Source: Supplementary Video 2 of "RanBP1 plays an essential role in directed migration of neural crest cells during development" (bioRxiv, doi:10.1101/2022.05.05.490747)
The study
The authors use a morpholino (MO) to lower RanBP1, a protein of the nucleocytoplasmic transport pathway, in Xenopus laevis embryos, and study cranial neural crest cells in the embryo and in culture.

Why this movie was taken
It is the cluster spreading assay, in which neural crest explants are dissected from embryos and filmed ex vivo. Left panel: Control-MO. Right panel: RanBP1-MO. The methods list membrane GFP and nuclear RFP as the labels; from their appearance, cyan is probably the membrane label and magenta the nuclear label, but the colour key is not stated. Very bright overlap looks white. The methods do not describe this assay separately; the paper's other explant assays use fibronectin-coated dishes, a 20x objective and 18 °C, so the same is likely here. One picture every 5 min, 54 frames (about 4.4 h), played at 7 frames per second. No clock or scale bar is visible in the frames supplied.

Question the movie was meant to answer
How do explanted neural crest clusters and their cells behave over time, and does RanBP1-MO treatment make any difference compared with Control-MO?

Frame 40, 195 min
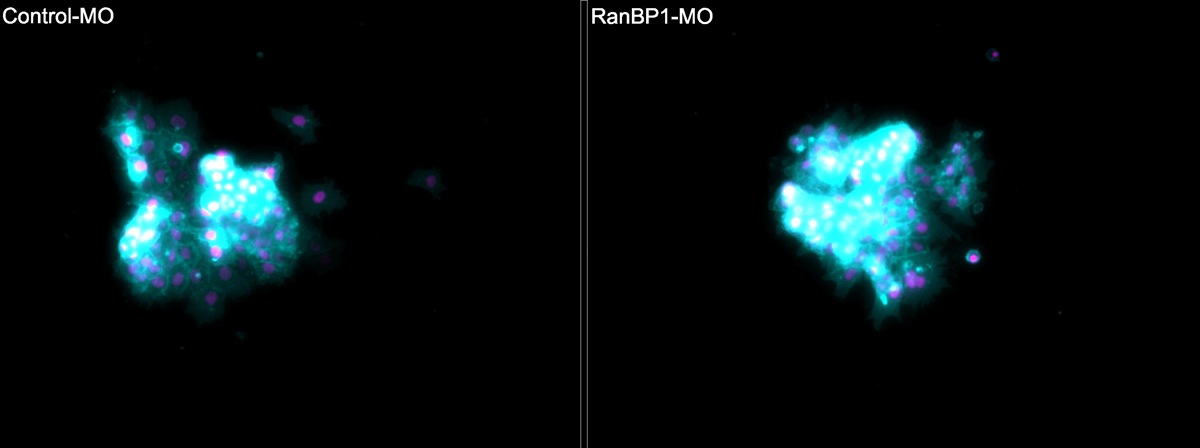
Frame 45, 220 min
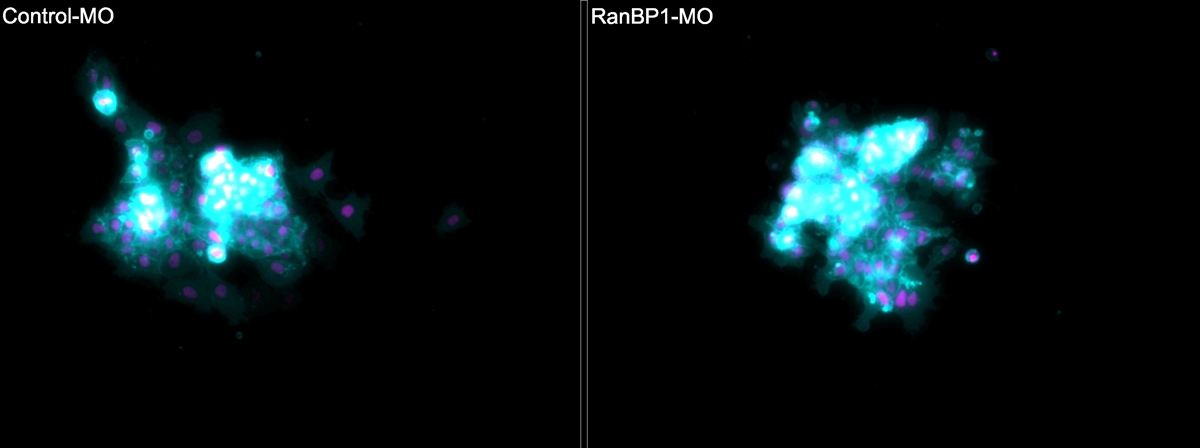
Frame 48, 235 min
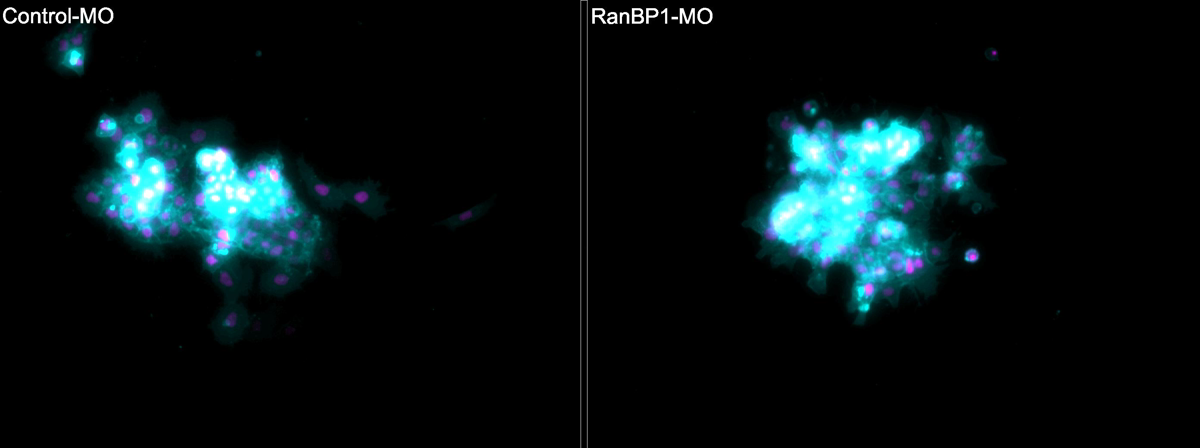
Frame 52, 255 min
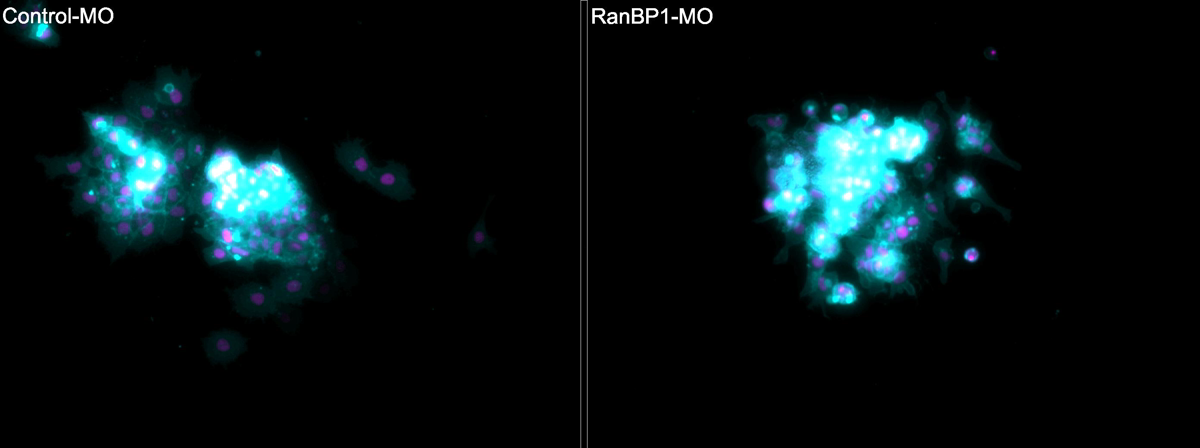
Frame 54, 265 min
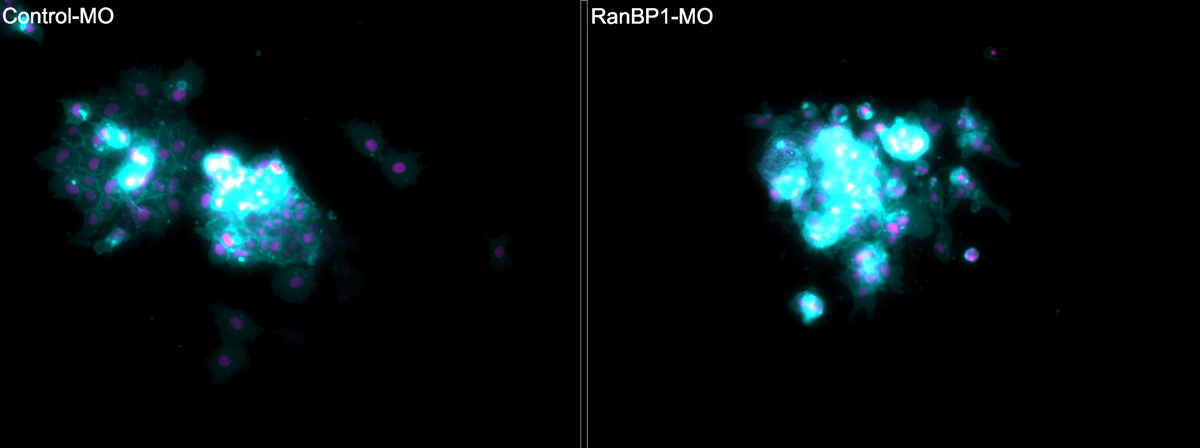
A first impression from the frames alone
Spread knockdown tissue contracts back into beads, like dewetting. Seen: after the fan spreads at 205-220 min, it contracts from about 250 min into compact rounded clumps, one hanging on a thin strand at 260 min before standing alone at 265 min; a control lobe flattens into a monolayer over the same interval. Established: in other cell sheets, rising contractility or failing matrix adhesion can make tissue dewet into droplets. Inference: knockdown may shift the balance toward cohesion over substrate adhesion, a failure to maintain spreading rather than to start it.

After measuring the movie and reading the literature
Local clumping real, but controls do it too
One lobe of a single RanBP1-depleted neural crest explant really does pull in and shed a small rounded clump of cells, but the explant as a whole does not shrink, and the two control explants filmed also retract locally and pinch off clumps, so these films give no good evidence for a knockdown-specific dewetting.

What cannot be tested comes first. The dewetting idea needs a readout of adhesion or contractility, several size-matched explants, and a longer film. None exists here: there is one explant per condition, the knockdown one starts thicker, and filming stops at the fan's smallest extent.

Neural crest explants normally flatten on fibronectin, extend lobes and split. The reader reported that the RanBP1-depleted explant spreads and then draws back into beads. In one lobe this is real. The lower fan spreads until about 220 min and then loses 37-51% of its footprint across nine window and threshold settings, partly because cells leave the window. It yields two fragments: a bead of about two or three cells, and a larger clump that is still spread at its rim. Drift is about 4 px.

The wider claim fails. Total footprint stays within about 3% after 220 min and the share of thick tissue falls from 0.57 to 0.48. Five of twelve sectors end within 6% of their largest extent. From 180 min on, four of twelve knockdown sectors lose at least 30%, and so do four of twelve control sectors; moving the centre gives 2-4 against 3-5. The whole control contracts by 7% at 140-160 min and thickens while doing so. The control lobe cited as flattening had first lost 21% of its window, partly through a departing bead.

A group necks off and separates in both control explants, in this movie and in Movie S1. The S1 group shrinks by only 7-16% and is chasing SDF-1, so it matches the pinching off better than the rounding. The one other knockdown explant shows no beading, but it is cropped.

Some results lean the other way. Knockdown net spreading has stalled while the control grows, its area above a middle threshold drops 6%, and its fragments look rounder by eye, though measured clump solidity does not show this. The control also moves more, which inflates its sector losses.

My reading, about 65%, is ordinary remodelling and dispersal. The nearest opened paper shows that tension at contacts drives crest cells apart, and control explants form segments by 4 h. That tension acts here is inference. Late breakup of a thicker or slower explant is the main alternative, and ghost-like cells suggest some ill health at the top and upper left.

The paper claims impaired cluster spreading but plots single-cell shape and tracks, with no cluster area. Footprint curves from many thickness-matched explants, filmed for several more hours, would settle it.

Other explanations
1. Knockdown-specific dewetting. For: fan -37% to -51%, rounded clumps, net spreading stalled, area >40 down 6%. Against: total area flat, thick share falling, equal late sector count in the control, control also contracts transiently (-7.2%), not seen in the cropped S1 knockdown. The needed tests (adhesion or myosin readout, size-matched explants, longer film) cannot be run. About 12%.
2. Delayed dispersal of a thicker or slower explant: more than one bright clump first appears at f16 in control and f40 in knockdown (sampled every 3 frames). Fits the paper's slower cells, but start thickness and knockdown cannot be separated with one explant per condition. About 15%.
3. Dying or mitotic cells. Ghost-like rounded cells and a granular patch lie at the top and upper left at f50-54, so ill health may contribute there; the two fan fragments have several nuclei, and the larger keeps a spread skirt. No death marker. About 6%.
4. Display, drift or focus. The fall holds at nine window/threshold settings and drift is small; saturation may smooth clumps. About 2%.

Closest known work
Nearest opened: PMC5988567 (passages): Xenopus neural crest cells separate after collision as adhesions at the contact disassemble and tension builds; Src/FAK inhibition reduces explant dispersal. Same: tissue, separation. Differs: single-cell collisions and 18 h dispersal, no multicellular rounding, no RanBP1.
PMC4920151 (opened, passages): control crest explants on fibronectin expand as a sheet by 2 h and form segments or streams by 4 h; Dse-morphant cells round within 30 min, detach and fail to adhere. Same: assay, normal splitting by 4 h. Differs: failure from the start.
PMC4786774 (opened, passages): cadherin-11 morphant crest rounds and blebs, losing focal adhesions. Differs: failure to spread, not late retraction.
Listings only, not opened: PMC11908352, PMC12442610, PMC11378474 (active wetting), PMC6137820 (RanBP1-LKB1 in neurons).
Left as new: only the description of one lobe's late retraction in one RanBP1-MO explant; no mechanism.

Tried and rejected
Whole area and thick share at several thresholds: no whole-explant contraction, except area >40 down 6%. Lost/gained pixels: loss no higher in knockdown, but net growth stalled there. Angular sectors, five centres: knockdown no more than control; the fan sectors themselves are flagged (0.44, 0.46), so the measure finds the visible case. Sliding windows the size of the fan: late losses >=37% in 14% of control and 11% of knockdown positions (170x85), 15% and 10% (120x120); overlapping and inflated by movement, so weak. Bright clump count and solidity: 4 and 0.88 control, 5 and 0.84 knockdown at f52, no excess roundness. First tracking of the S1 control group failed at f33-35 and was redone. Nuclear counts in clumps are approximate.

